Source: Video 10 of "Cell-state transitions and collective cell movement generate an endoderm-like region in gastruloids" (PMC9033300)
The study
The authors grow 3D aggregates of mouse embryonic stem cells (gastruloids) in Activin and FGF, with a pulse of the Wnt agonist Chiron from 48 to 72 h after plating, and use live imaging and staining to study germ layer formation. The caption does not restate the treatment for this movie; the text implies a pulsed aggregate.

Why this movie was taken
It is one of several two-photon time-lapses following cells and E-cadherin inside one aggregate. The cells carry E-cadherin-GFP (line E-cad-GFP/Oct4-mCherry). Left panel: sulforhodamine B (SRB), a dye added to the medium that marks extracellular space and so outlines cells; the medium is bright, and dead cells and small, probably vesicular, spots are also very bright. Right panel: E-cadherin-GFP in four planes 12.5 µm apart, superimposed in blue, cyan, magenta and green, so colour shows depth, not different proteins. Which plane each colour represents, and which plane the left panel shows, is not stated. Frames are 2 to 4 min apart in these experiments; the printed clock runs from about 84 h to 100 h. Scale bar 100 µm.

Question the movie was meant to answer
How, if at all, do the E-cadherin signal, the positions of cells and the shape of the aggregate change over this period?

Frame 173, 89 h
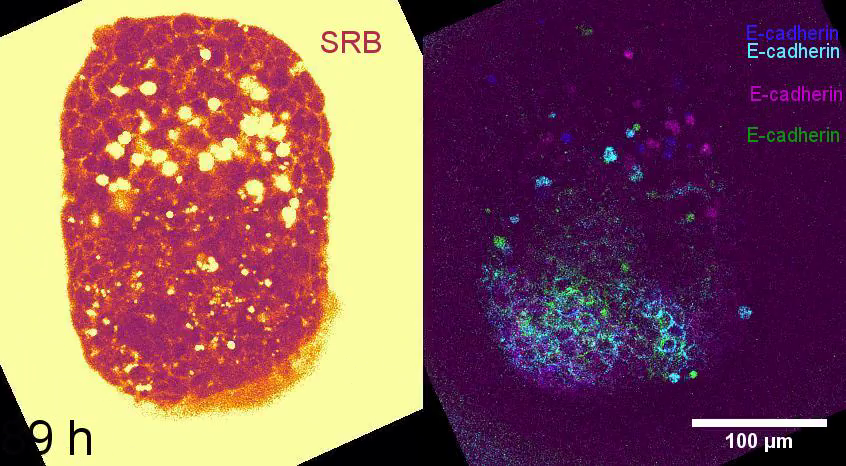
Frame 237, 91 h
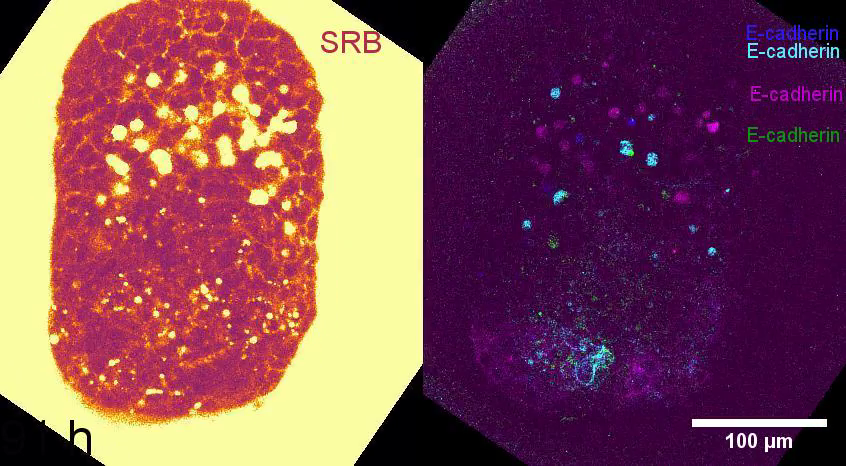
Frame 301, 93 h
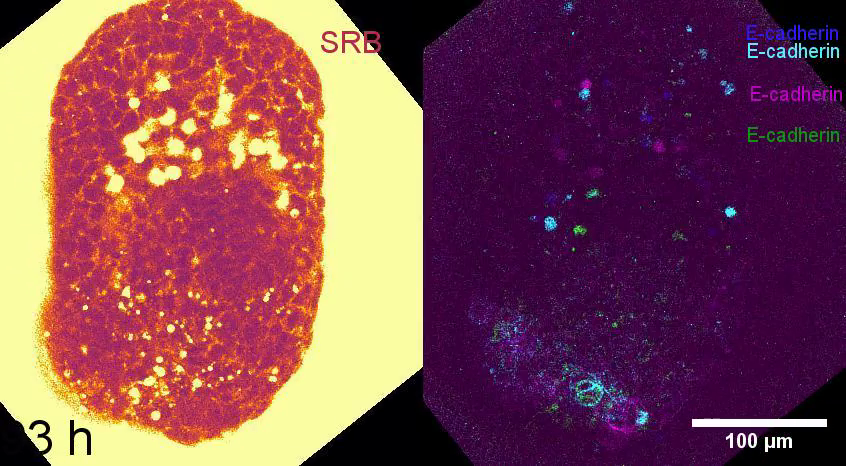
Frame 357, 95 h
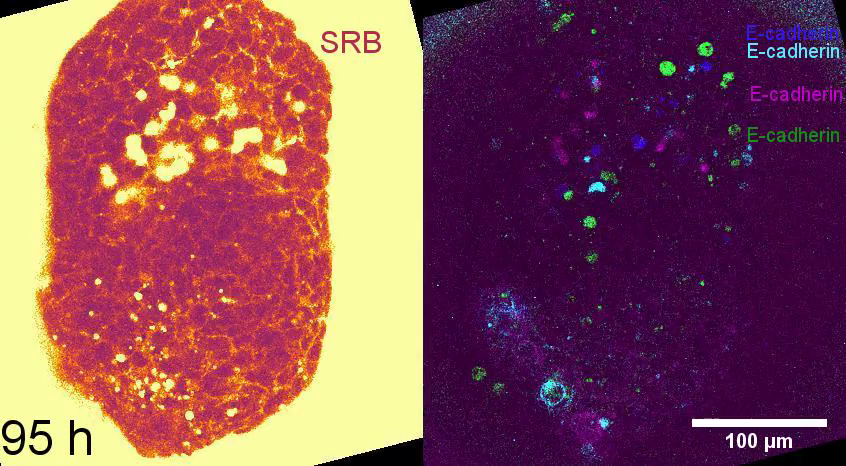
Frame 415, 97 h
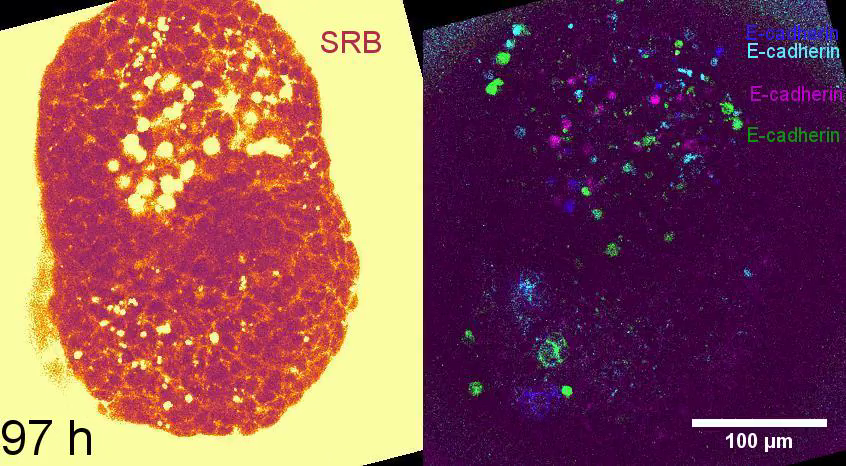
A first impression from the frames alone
The E-cadherin groups sweep together around the pole, away from the flank that later bulges. Seen: at about 89-90 h one E-cadherin group lies near the future bulge flank and another sits centrally. The flank group appears to pass to the tip (about 91-93 h), cross it, and end on the opposite side by 97-100 h, a net displacement of roughly 100 µm or more. The central ring shifts the same way over a shorter distance, and the third group moves up its flank late on. Dead cells on that same flank shift toward the core from about 95 to 100 h, opposite to the rising third group, so leftover whole-body rotation does not easily explain both. Inference: the core may flow or shear relative to the cap, carrying the islands, rather than E-cadherin simply fading in place. If so, the final clusters may descend from groups already present at 89 h. The notes treat the clusters as gathering and do not describe this sweep. Caveat: group identity is inferred across plane changes and a dim spell near 94-95 h.

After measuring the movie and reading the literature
E-cadherin islands swept past tip, opposite the bulge
In one mouse gastruloid, one of three clusters of cells that kept E-cadherin travels from one flank around the tip to the opposite flank in about 16 hours, while a bulge with little detectable E-cadherin in the imaged planes grows out of the side it left.

Two results speak against the strong form of this claim. SRB flow carried from the island's starting point covers only about 55 of the 132 um it travels, and a rigidly turning core was not found. Movement in depth could not be tested because the plane order is unknown. The finding is one island in one aggregate.

The observation itself holds. The movie follows a mouse gastruloid whose E-cadherin network breaks into a few islands opposite a cap of dead cells. One of three groups starts on the right flank, moves toward the pole, crosses the midline at about 94-95 h and climbs the left flank, from +51 to -81 um relative to the outline centroid. The central ring shifts 38 um left; the third group rises 35 um but does not move left. A tracking-free measure agrees: lower-half signal is roughly balanced until frame 281 and reaches -0.47 by frame 457, easing to -0.26. Identity through the dim spell at frames 341-353 is likely, not proven.

Rigid motion is a poor account for this island. The cap turns about 13 degrees the other way. Over six separate intervals SRB flow predicts its displacement better than either rigid model in six of six, and the central ring's in four of six; for the third group it does no better than rigid motion. The flow method recovers about 90% of a synthetic swirl. Averaged block correlation shows tissue streaming into the right flank at 12-16 um/h from frame 321 and rising on the left at 5-7 um/h. So asymmetric core flow probably contributes most, with active migration or a twist in depth possibly supplying the rest. The dead cells' movement toward the core, used by the first reader, was not confirmed.

Neither of two other E-cadherin movies shows the sweep, though both stop or are cropped early; T-Bra in video 14 shifts in a similar way, +0.12 to -0.49, away from its later bulge.

The paper reports flow to the tip, peripheral backflow and islands gathered at the tip. A fixed 96 h aggregate in Fig 4 supplement 2 already shows islands spread around the far lobe. What remains is the tracked passage of an island through the pole to the side opposite a new bulge. 3D tracking of islands and sparse nuclei in several aggregates would decide it.

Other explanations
1. Leftover rigid rotation or registration error: rigid models miss B by 31-38 um per interval on average against 12 um for flow, and cap rotation has the wrong sense. 0.05 as main cause for B. For C it is not excluded.

2. Roll or twist in depth: B changes colour, so depth does change; plane order could not be established, so this was not testable. Cap bodies in the same panels do not sweep left, but a twist of core against cap could make up part of the distance flow does not explain. 0.15.

3. Identity swap at the dim spell (341-353): same layout and neighbour body before and after. 0.1. B's measured position jumps 30 um between frames 357 and 373, the least secure link.

4. Active migration or sorting of the islands: consistent with the flow shortfall; untested. 0.15 as main cause.

5. Outline centroid moved by the bulge: it inflates the late centroid figures, but the shift is larger in the cap frame and most of B's first 53 um came before the bulge. 0.05 as main cause.

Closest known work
PMC9033300 (source, passages opened): same islands, flow to the tip and peripheral recirculation. Left as new: one tracked island passing the pole to the flank opposite a later bulge, in one aggregate.

PMC13752376 (opened by word search only): tissue streams in gastruloids and alternative routes of elongation; the passages found describe migration streams, not E-cad islands crossing a tip. It cites Gsell et al. on Marangoni-like tissue flows in embryonic organoids, from the source group; that paper was not found or opened and may well cover asymmetric recirculation.

PMC13160121, PMC5702072, PMC11607688 (not opened; listings): germ layer segregation and T-Bra polarization; no island transport in the opening lines.

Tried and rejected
Automatic centroid tracking collapsed onto the brightest ring; replaced by keyframes. Colour unmixing and colour-change counts did not fix plane order. Whole-pixel single-step block matching was too noisy for rotation: core minus cap was +4.6, +2.9, -3.6, +0.3, -3.9 deg/h over five epochs. Averaged disc curl for the core was +2.9, -0.4, -1.4, -2.0, -1.8 deg/h, against a steadily clockwise core. Linked dead-body tracks were too few in the core. Flow at the pole is only about 2 um/h leftward, slower than the islands. Video 14 after about 97 h was dropped: cropped field, mainly dead cells, metric flips sign.

